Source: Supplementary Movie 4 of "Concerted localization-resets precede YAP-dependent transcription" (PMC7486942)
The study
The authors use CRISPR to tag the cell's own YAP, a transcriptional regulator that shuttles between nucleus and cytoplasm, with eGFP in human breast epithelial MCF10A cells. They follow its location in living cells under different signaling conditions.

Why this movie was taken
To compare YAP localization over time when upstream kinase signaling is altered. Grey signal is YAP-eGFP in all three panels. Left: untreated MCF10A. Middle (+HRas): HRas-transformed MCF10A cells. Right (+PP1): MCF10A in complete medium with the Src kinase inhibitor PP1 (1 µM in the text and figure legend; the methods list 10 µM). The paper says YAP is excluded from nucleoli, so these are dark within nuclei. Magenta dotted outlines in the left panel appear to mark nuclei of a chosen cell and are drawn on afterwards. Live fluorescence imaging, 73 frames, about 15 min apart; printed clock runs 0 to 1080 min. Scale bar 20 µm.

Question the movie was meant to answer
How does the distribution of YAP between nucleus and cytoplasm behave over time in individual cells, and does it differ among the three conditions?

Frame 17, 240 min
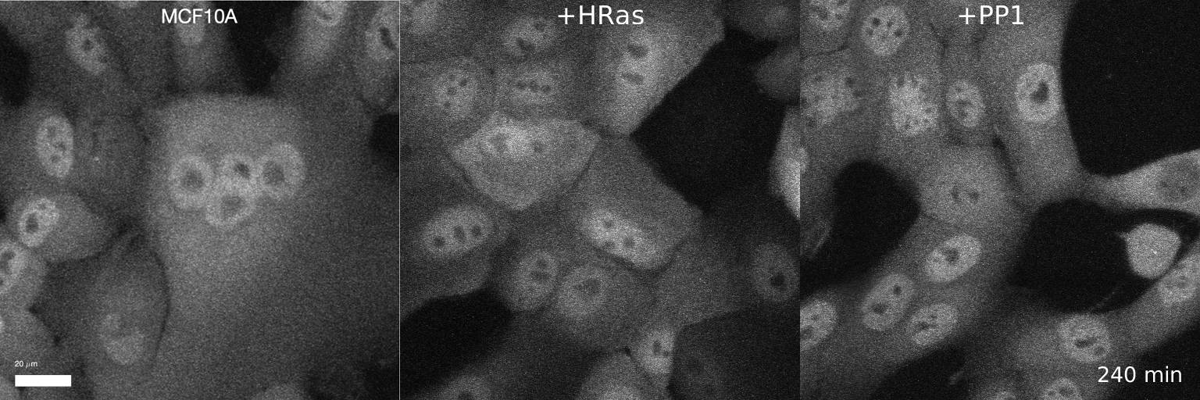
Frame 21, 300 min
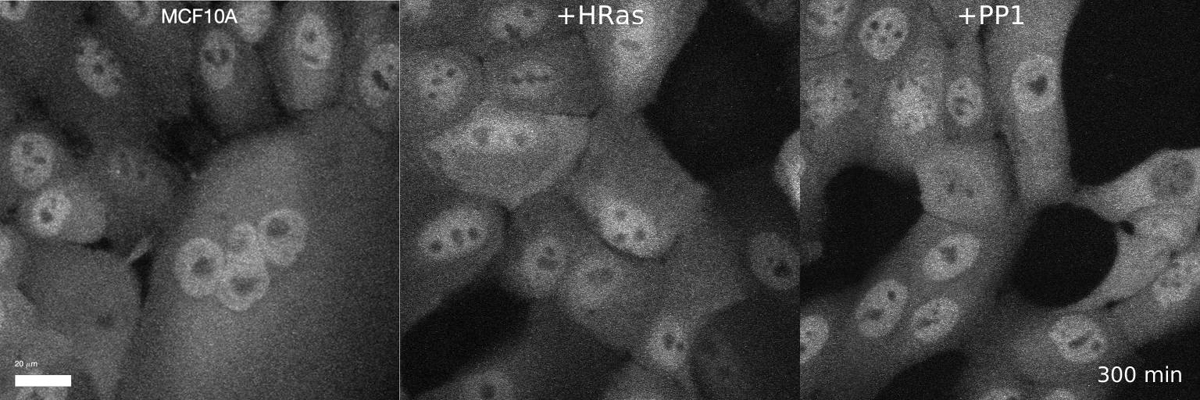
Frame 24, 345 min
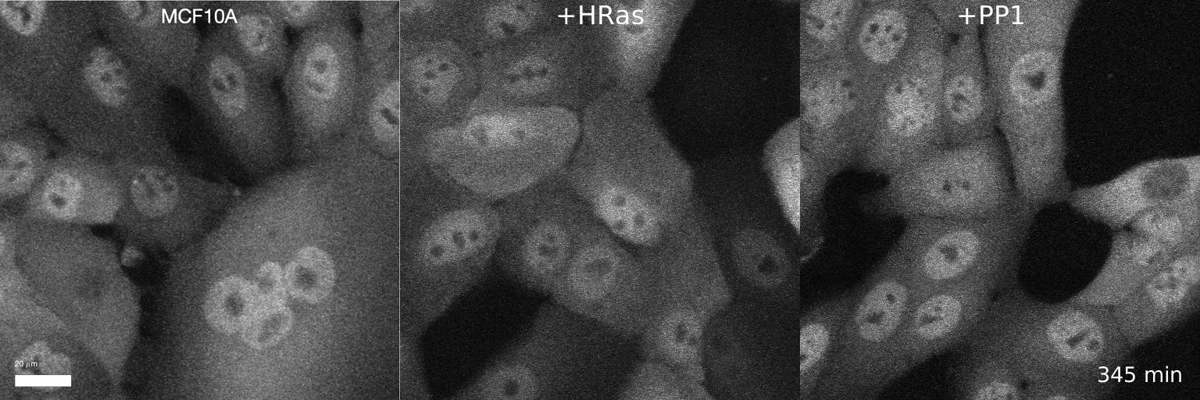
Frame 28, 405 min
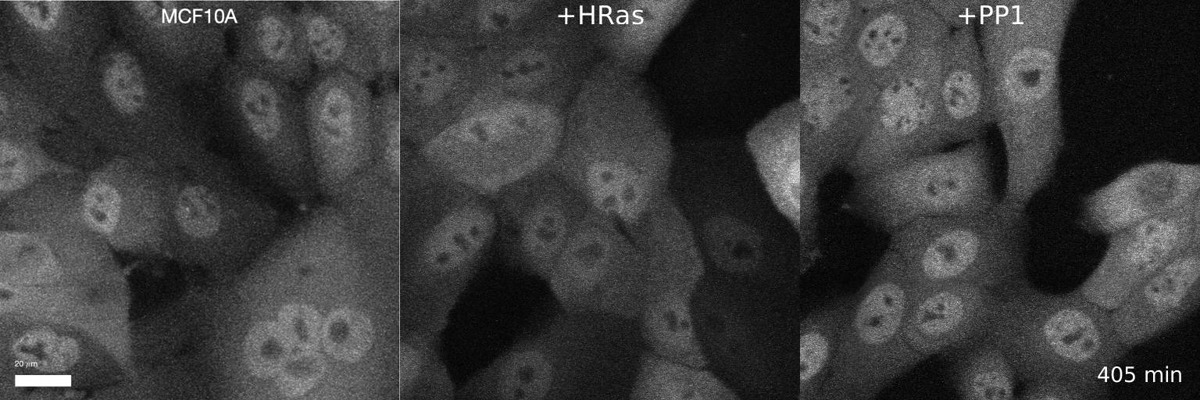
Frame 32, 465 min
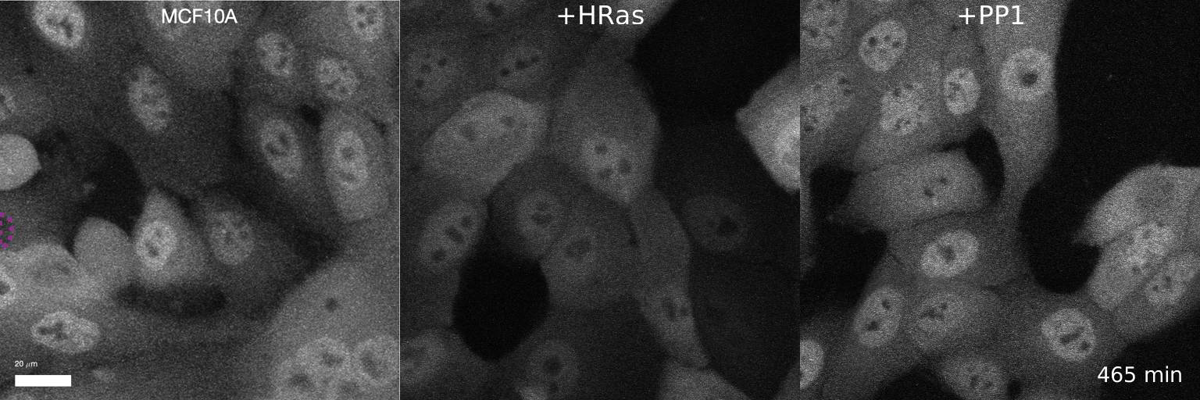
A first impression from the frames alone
One untreated cell goes through two falls and one recovery of nuclear YAP, then divides. Seen: the nucleus fades to near balance at about 240-300 min and returns from 315 to 345 min. It is clearest at about 390-450 min and fades again at about 510-555 min. The same cell then contracts (585 min), becomes an even sphere (600 min) and is two bodies by 615 min. Its constant position beside the strongly enriched neighbour links the recovered nucleus to the later mitotic sphere, which the notes treat separately. Inference: this may be a slow swing of several hours ending in a premitotic decline, and not random flicker. Small nucleoli stay visible through the first dip. The neighbour a cell-width away does not follow, which argues against a global cause. Local height change and focus remain possible.

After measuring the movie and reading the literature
One breast cell's YAP dips, recovers, then divides
In one untreated breast cell the growth regulator YAP lost its nuclear enrichment and regained it over about three hours before the cell divided, a swing of the kind the paper already reports, and neighbouring cells weakened at the same times, so nothing ties it to the coming division.

The missing tests come first. There is no z-stack, nuclear marker or density measurement here, and the neighbour test came out partly against an event private to this cell. The full sequence rests on one cell.

That cell is followed without a break. Its nucleus can be traced from 90 min to the sphere at 600 min and two bodies at 615 min, so the first reader joined the right cells.

The first fall is large. Contrast between nucleus and cytoplasm goes from about 1.5 to 1.04 between 210 and 255 min, then climbs to 1.9 by 420 min. After correction for flicker, nuclear signal drops about 13% and cytoplasm gains about 25%. Fine nuclear texture does not blur during the dip, and nucleoli, normally brighter than cytoplasm here, fall below it in most directions at 255 min. The latter depends on patch choice: it fails against the darkest directions. I put a real loss and return of nuclear YAP at about 65%.

The reader argued that neighbours do not follow. For the first fall, 2 of 3 measured neighbours do weaken. Cell S goes from 1.27 to 0.88 between 255 and 285 min and stays low. Touching cell L declines from 2.1-2.6 to about 1.5-1.6, through brighter cytoplasm. Cell U is steady. A local influence, perhaps the neighbours pressing in at that time, fits; it is untested.

The second fall is weaker. Contrast declines from 1.9 to about 1.4-1.5, mostly because cytoplasm brightens. U and R1 fall strongly over the same clock time, R2 slightly, and U divides about three hours later than the target. Of three other dividing cells in the panel, none shares the target's timing before division. The final vanishing, with loss of nucleoli and rounding, is what entry into mitosis looks like.

So the observation is confirmed, and the interpretation only in part. The dip is probably real and lasts hours, but one dip shows no period, and the later decline is not tied to division.

The paper already reports this kind of swing: its text, Fig. 3a with two falls and a recovery in one untreated cell, and Supplementary Fig. 2 on frequency and amplitude. Fig. 2c plots the fall of N/C with density, and Fig. 7 treats mitosis as a reset. The slight downward drift before mitosis in Fig. 7d is not discussed in the passages I read, and this cell cannot settle it. What remains new is one more example.

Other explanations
A. Premitotic programme of YAP decline. For: Fig. 7d mean N/C (24 divisions) drifts from about 1.27 to about 1.16 before the mitotic step, same sign as this cell. Against: 0 of 3 other dividing cells in this panel share its timing. O rises from 0.71 to about 1.3; M is low near -215 min, climbs to 1.57 at -155, falls again to about 1.2 and is 1.3-1.6 just before; U falls at about -350 to -190 min and then stays flat. About 15% as a contributor.

B. Focus or height change explains the whole first fall. For: one plane; cytoplasm brightens in L too; patch-dependent nucleolus test. Against: nuclear texture unchanged; nuclear signal falls while L's does not to the same degree. About 30%.

C. Local trigger by incoming neighbours, the giant cell included. For: neighbours press in at frames 16-21 and the cell opens as YAP returns; S, also beside the giant cell, falls within about 30 min. Against: timing only; S does not recover with the target; U is spared. About 45% as a trigger.

D. Slow oscillation of hours. One dip and one weak decline cannot show a period. Below 10%.

E. Wrong cell identity. Rejected by the track.

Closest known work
Nearest: PMC7486942, the source (opened). Same cells and reporter, same kind of fall-recovery-fall in one untreated cell (Fig. 3a), and mean N/C through division (Fig. 7d). What differs: this individual cell's swing followed by its own division is not shown. What is left as new: one more example, no new rule.
PMC8767199 (opened at matching passages): mouse embryo 'mitotic reset', nuclear YAP in both daughters after division; different system, after rather than before division.
PMC8443275 (opened at matching passages): compression by neighbours sends YAP to the cytoplasm in human stem cells; bears only on the local-trigger rival.
Manning et al. 2018, Yorkie fluctuations in vivo: seen only as a citation, not found by search, not read.

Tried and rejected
Identity error: rejected. Repeated or spliced frames: none seen. Bleaching: no steady decay of panel mean. Exposure flicker: present, so ratios and reference nuclei were used. Complete defocus at the dip: unlikely, texture unchanged, but the nucleolus test is weaker than I first took it to be. My first statement that L and U both escape the first dip was wrong: L weakens and S falls. Fixed interval before division: 0 of 3 other dividing cells (rings may include neighbours, and the outline on O limits the measuring area). N/C at 585 min (2.73) is invalid because patches fell outside the contracted cell. The 30-40 pixel rings for U and R1 mix in neighbours, so their falls are approximate. Movie 3 outline reader failed in 48 of 50 frames.

